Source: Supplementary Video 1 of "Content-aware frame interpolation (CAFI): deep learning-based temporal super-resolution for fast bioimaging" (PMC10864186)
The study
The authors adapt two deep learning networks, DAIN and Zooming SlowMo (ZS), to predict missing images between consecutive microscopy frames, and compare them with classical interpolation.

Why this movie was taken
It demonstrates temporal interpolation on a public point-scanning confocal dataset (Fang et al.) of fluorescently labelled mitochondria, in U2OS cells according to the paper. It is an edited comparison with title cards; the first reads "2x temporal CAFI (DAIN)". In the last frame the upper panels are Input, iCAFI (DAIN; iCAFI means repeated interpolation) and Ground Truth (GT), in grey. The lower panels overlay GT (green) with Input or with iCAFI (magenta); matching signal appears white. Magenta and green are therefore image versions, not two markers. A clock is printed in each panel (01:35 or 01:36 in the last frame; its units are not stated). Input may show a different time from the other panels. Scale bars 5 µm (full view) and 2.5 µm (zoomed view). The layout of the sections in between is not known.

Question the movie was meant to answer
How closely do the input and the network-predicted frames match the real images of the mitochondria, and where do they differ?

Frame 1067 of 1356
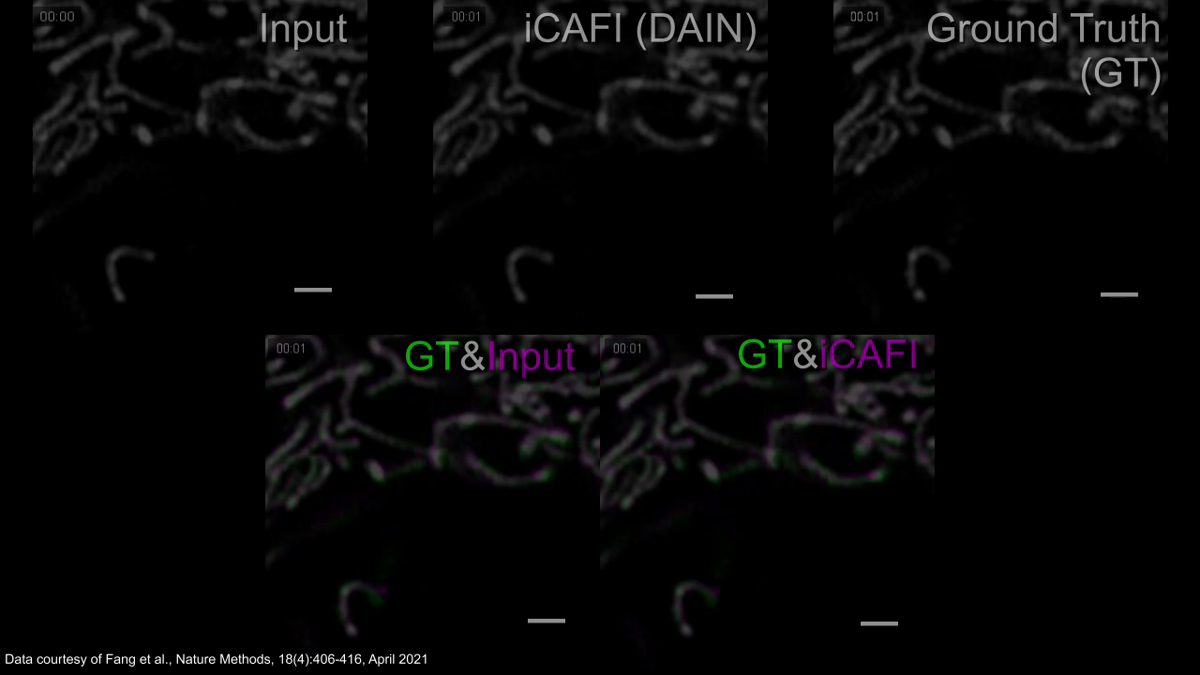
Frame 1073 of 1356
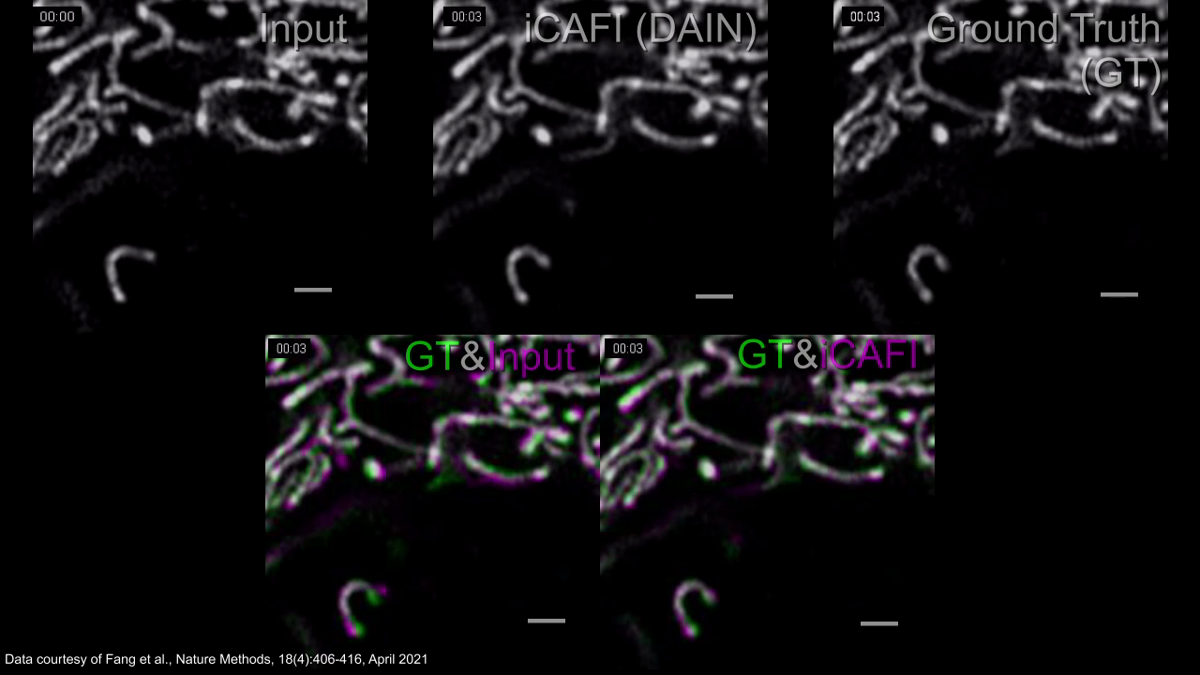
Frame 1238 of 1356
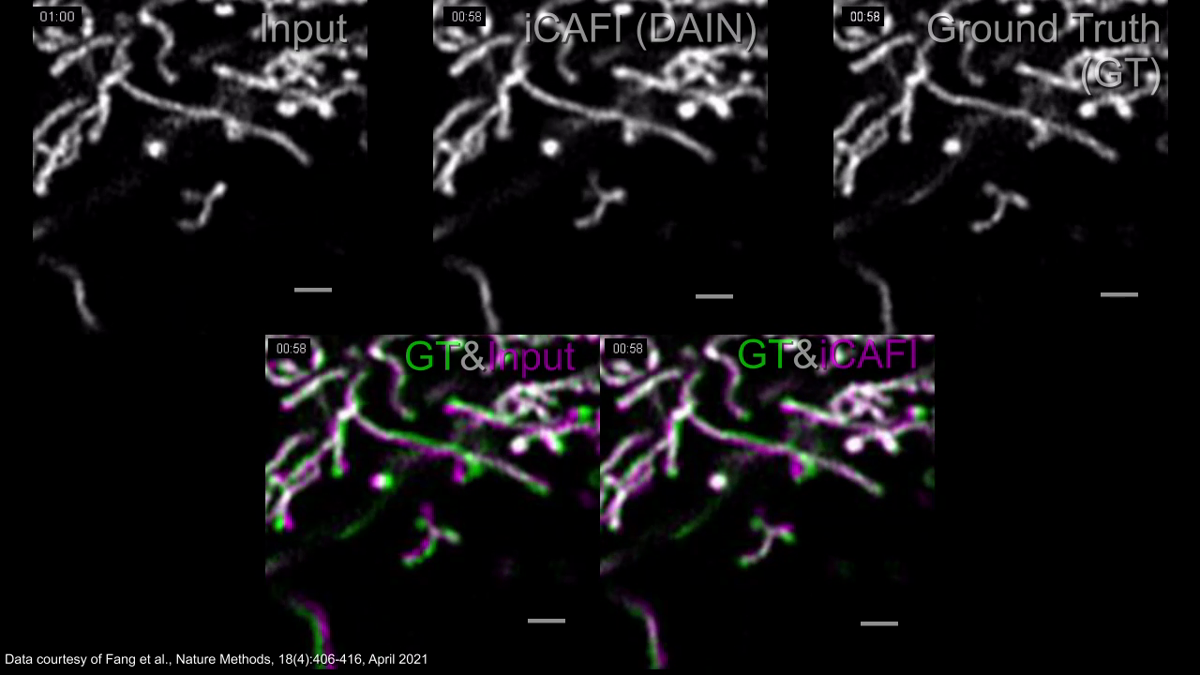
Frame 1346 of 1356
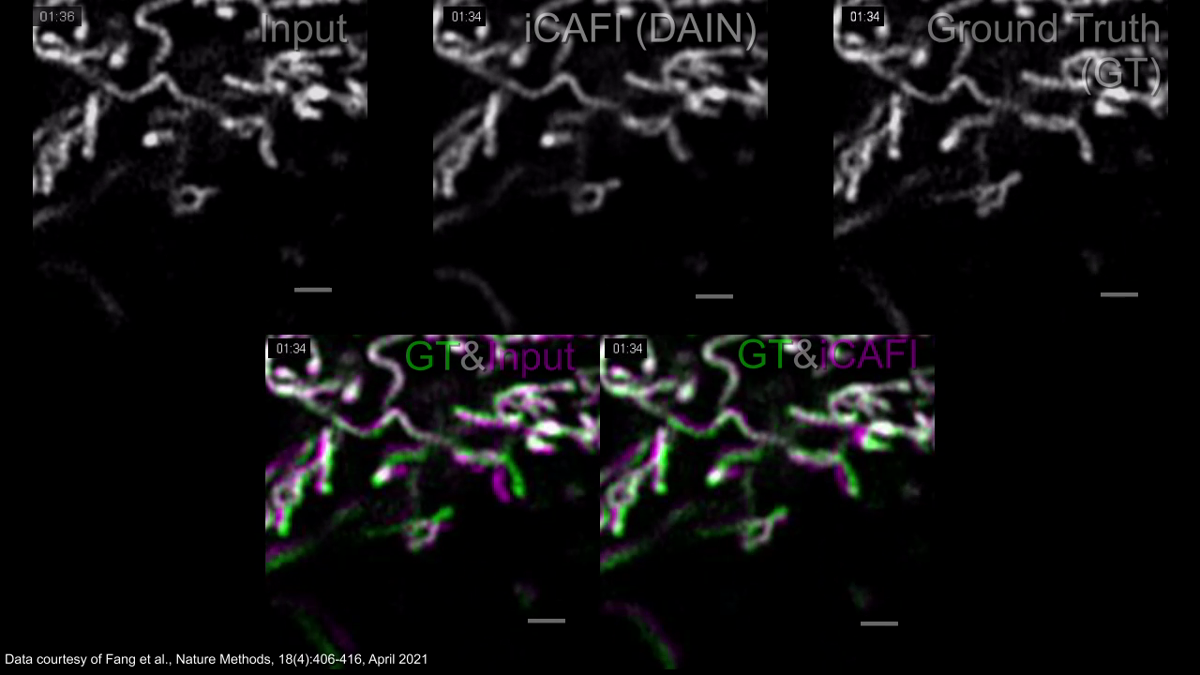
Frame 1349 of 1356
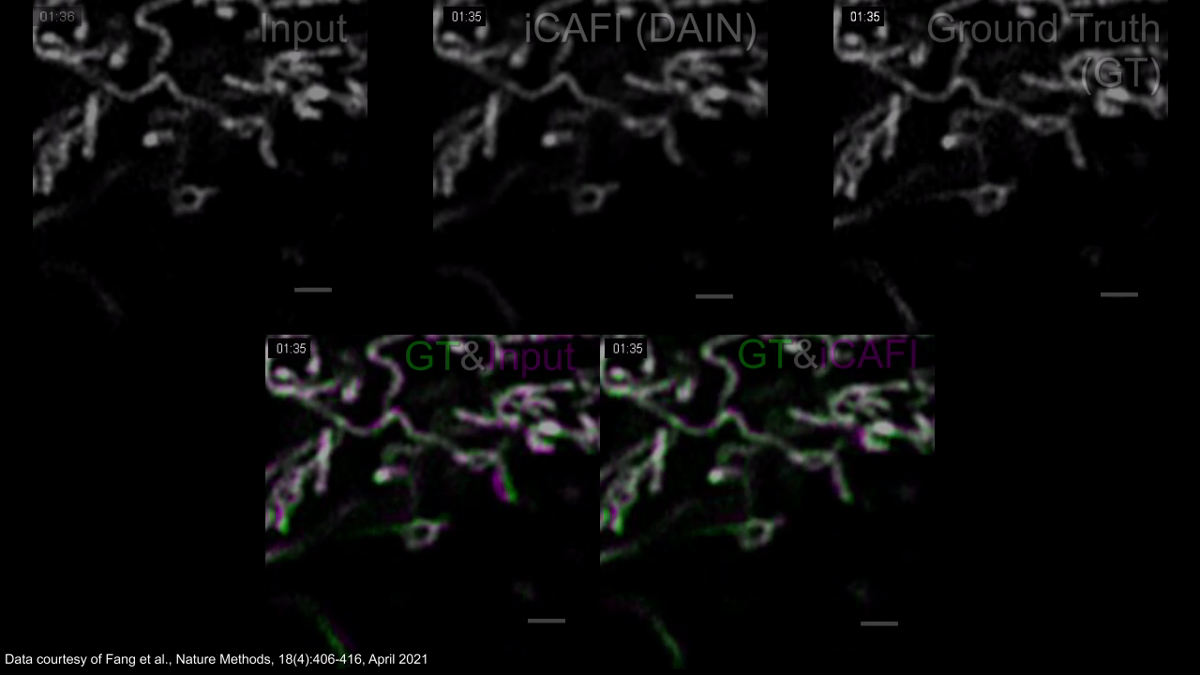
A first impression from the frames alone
The network often cross-fades mitochondria that jump, so one organelle becomes two weak ones. At 4x the straightened hook is drawn with its old curl, and the departing branched mitochondrion fades out at one site and in at another. For a user without real images this could create false splitting, fusion or transient contacts. Earlier notes' panel correlations also give a plain average of inputs about the same score (0.93 and 0.89) as prediction (0.92 at 2x, 0.88 halfway at 4x), so overall correlation hides this biological error.

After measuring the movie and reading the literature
Predicted frames double or delete jumping mitochondria
In one video of one cell, mitochondria that jump between two real images are usually drawn as two faint copies in the fourfold predicted frames, an error the authors already describe for other samples, and are more often dimmed or missing in the twofold frames.

First, what could not be tested. The reader's biological claim, that false splitting, fusion or contacts would be called, needs raw images, object tracking and fission/fusion scoring. None could be run. The cause is also untested, because motion fields were not available.

The observation itself is real. In the fourfold section an isolated mitochondrion stays curled in the real images at clock 9 and 10 and is straight at 11; all 3 predicted frames superimpose the old curl and the later rod. When a branched mitochondrion jumps between clock 32 and 36, the predicted midpoint is nearly half of each input (0.45 and 0.46, R2 0.81), so one organelle becomes two dim ones. The real panel is sharp in the same frames, so this is not a video dissolve.

Among objects landing on empty ground in the other input, 13 of 18 sites cross-fade in the fourfold close-up (9 of 12 midpoints) and 15 of 24 in the overlapping full view. In the twofold sections only 3 of 17 and 1 of 15 do, while 10 of 17 and 8 of 15 lose their brightness. "Often cross-fades" thus holds for fourfold only. Loss of the whole organelle was verified in two twofold examples; real organelles also left both sites in about half of sites.

Other movies split. In lysosomes DAIN cross-fades 30 of 41 zoomed twofold sites and ZS 6 of 41, against 8 of 41 in real images. Dictyostelium agrees weakly. Simulated particles do not double: 9.72 objects against 9.85 real at fourfold, although 100 of 134 sites there satisfy my index. The index alone is therefore not specific, and the mitochondrial claim rests on it together with the examples and the real-image baseline.

Scores: at the fourfold midpoint prediction and plain averaging are almost equal in correlation (0.859, 0.854) and overlap (0.603, 0.582). Component-count error favours prediction at fourfold and averaging at twofold; branch counts favour averaging.

DAIN warps both inputs and linearly blends them; failed motion matching would leave two copies. This is inference.

The source already says DAIN sometimes blends two input frames, with Fig. 6 arrows, and warns about iteration, fast motion and fission/fusion. General video work reports missing or duplicated wings. What remains unreported is the mitochondrial count and the twofold/fourfold difference. Jump counts at twofold resemble ZS, but texture is undecided; different fine-tuning, a gap effect or a labelling matter all stay open.

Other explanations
(1) Video dissolve or compression: GT is sharp in the same frame, anchors match GT at r about 1.0; <3%. (2) Real motion inside a scan: GT shows one sharp organelle; <3%. (3) My residual index misreads a correctly moved, half-overlapping object as cross-fade: true for the simulated particles (100 of 134 index hits, GT 56, yet no extra objects), so the index alone is not specific. For mitochondria the examples and the GT baseline (28% vs 72%) argue against it as the full account; about 10%. (4) Prediction is a plain average everywhere: cell-body correlation 0.979-0.987 with the average, but IoU is higher than averaging in 68-91% of zoomed frames. (5) For the 2x loss: one DAIN with a gap-dependent response: the few 4x second-stage jumps, also nominal gap 2, cross-fade 4 of 4 (zoom) and 2 of 2 (full), 0 erased, which argues against but uses predicted inputs; about 20%. Differently fine-tuned DAIN weights: about 55%, untested. ZS output under a DAIN label: jump counts resemble ZS (cross-fade p=1) not DAIN (p=0.00014), but texture is undecided: fine texture, total and dim signal 0.97/0.953/0.719 at 2x and 1.10/1.038/0.901 at 4x; ZS drops fine texture and dim signal more in lysosomes (texture 0.73 to 0.46, dim 0.47 to 0.17); about 25%.

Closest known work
PMC10864186 (source, opened): same DAIN blending artefact stated and drawn for Dictyostelium and lysosomes; not shown for mitochondria, at 4x, or with object counts. PMC11723460 (passages read): general video interpolation; with large motion other models give 'missing or duplicated wings', the same two failures in natural video; not microscopy. PMC13654930 (passages read): fast mitochondria, cites CAFI, restores spatially subsampled images from several frames; does not test this error in the passages read. PMC10184899 MitoTNT: abstract only. Five searches (24, 25, 26, 35, 39) found no object-level test of frame interpolation on mitochondria. Left as new: counts in one mitochondria video and the 2x/4x difference.

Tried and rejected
Claim that prediction is no better than averaging: too strong; IoU and missed area are slightly better, branch count and 2x component error worse. Claim that all DAIN output cross-fades: rejected by 2x mitochondria (3 of 17) and simulated particles. My first particle count (10.7 vs 14.2) was wrong, probably because crops included label text; lower crops give no difference. The 2x simulated jump census gave no result (correlations undefined). First texture test crashed, rerun in a check: undecided. Not possible here: raw data, flow fields, running either network, scoring of fission/fusion calls and tracks.

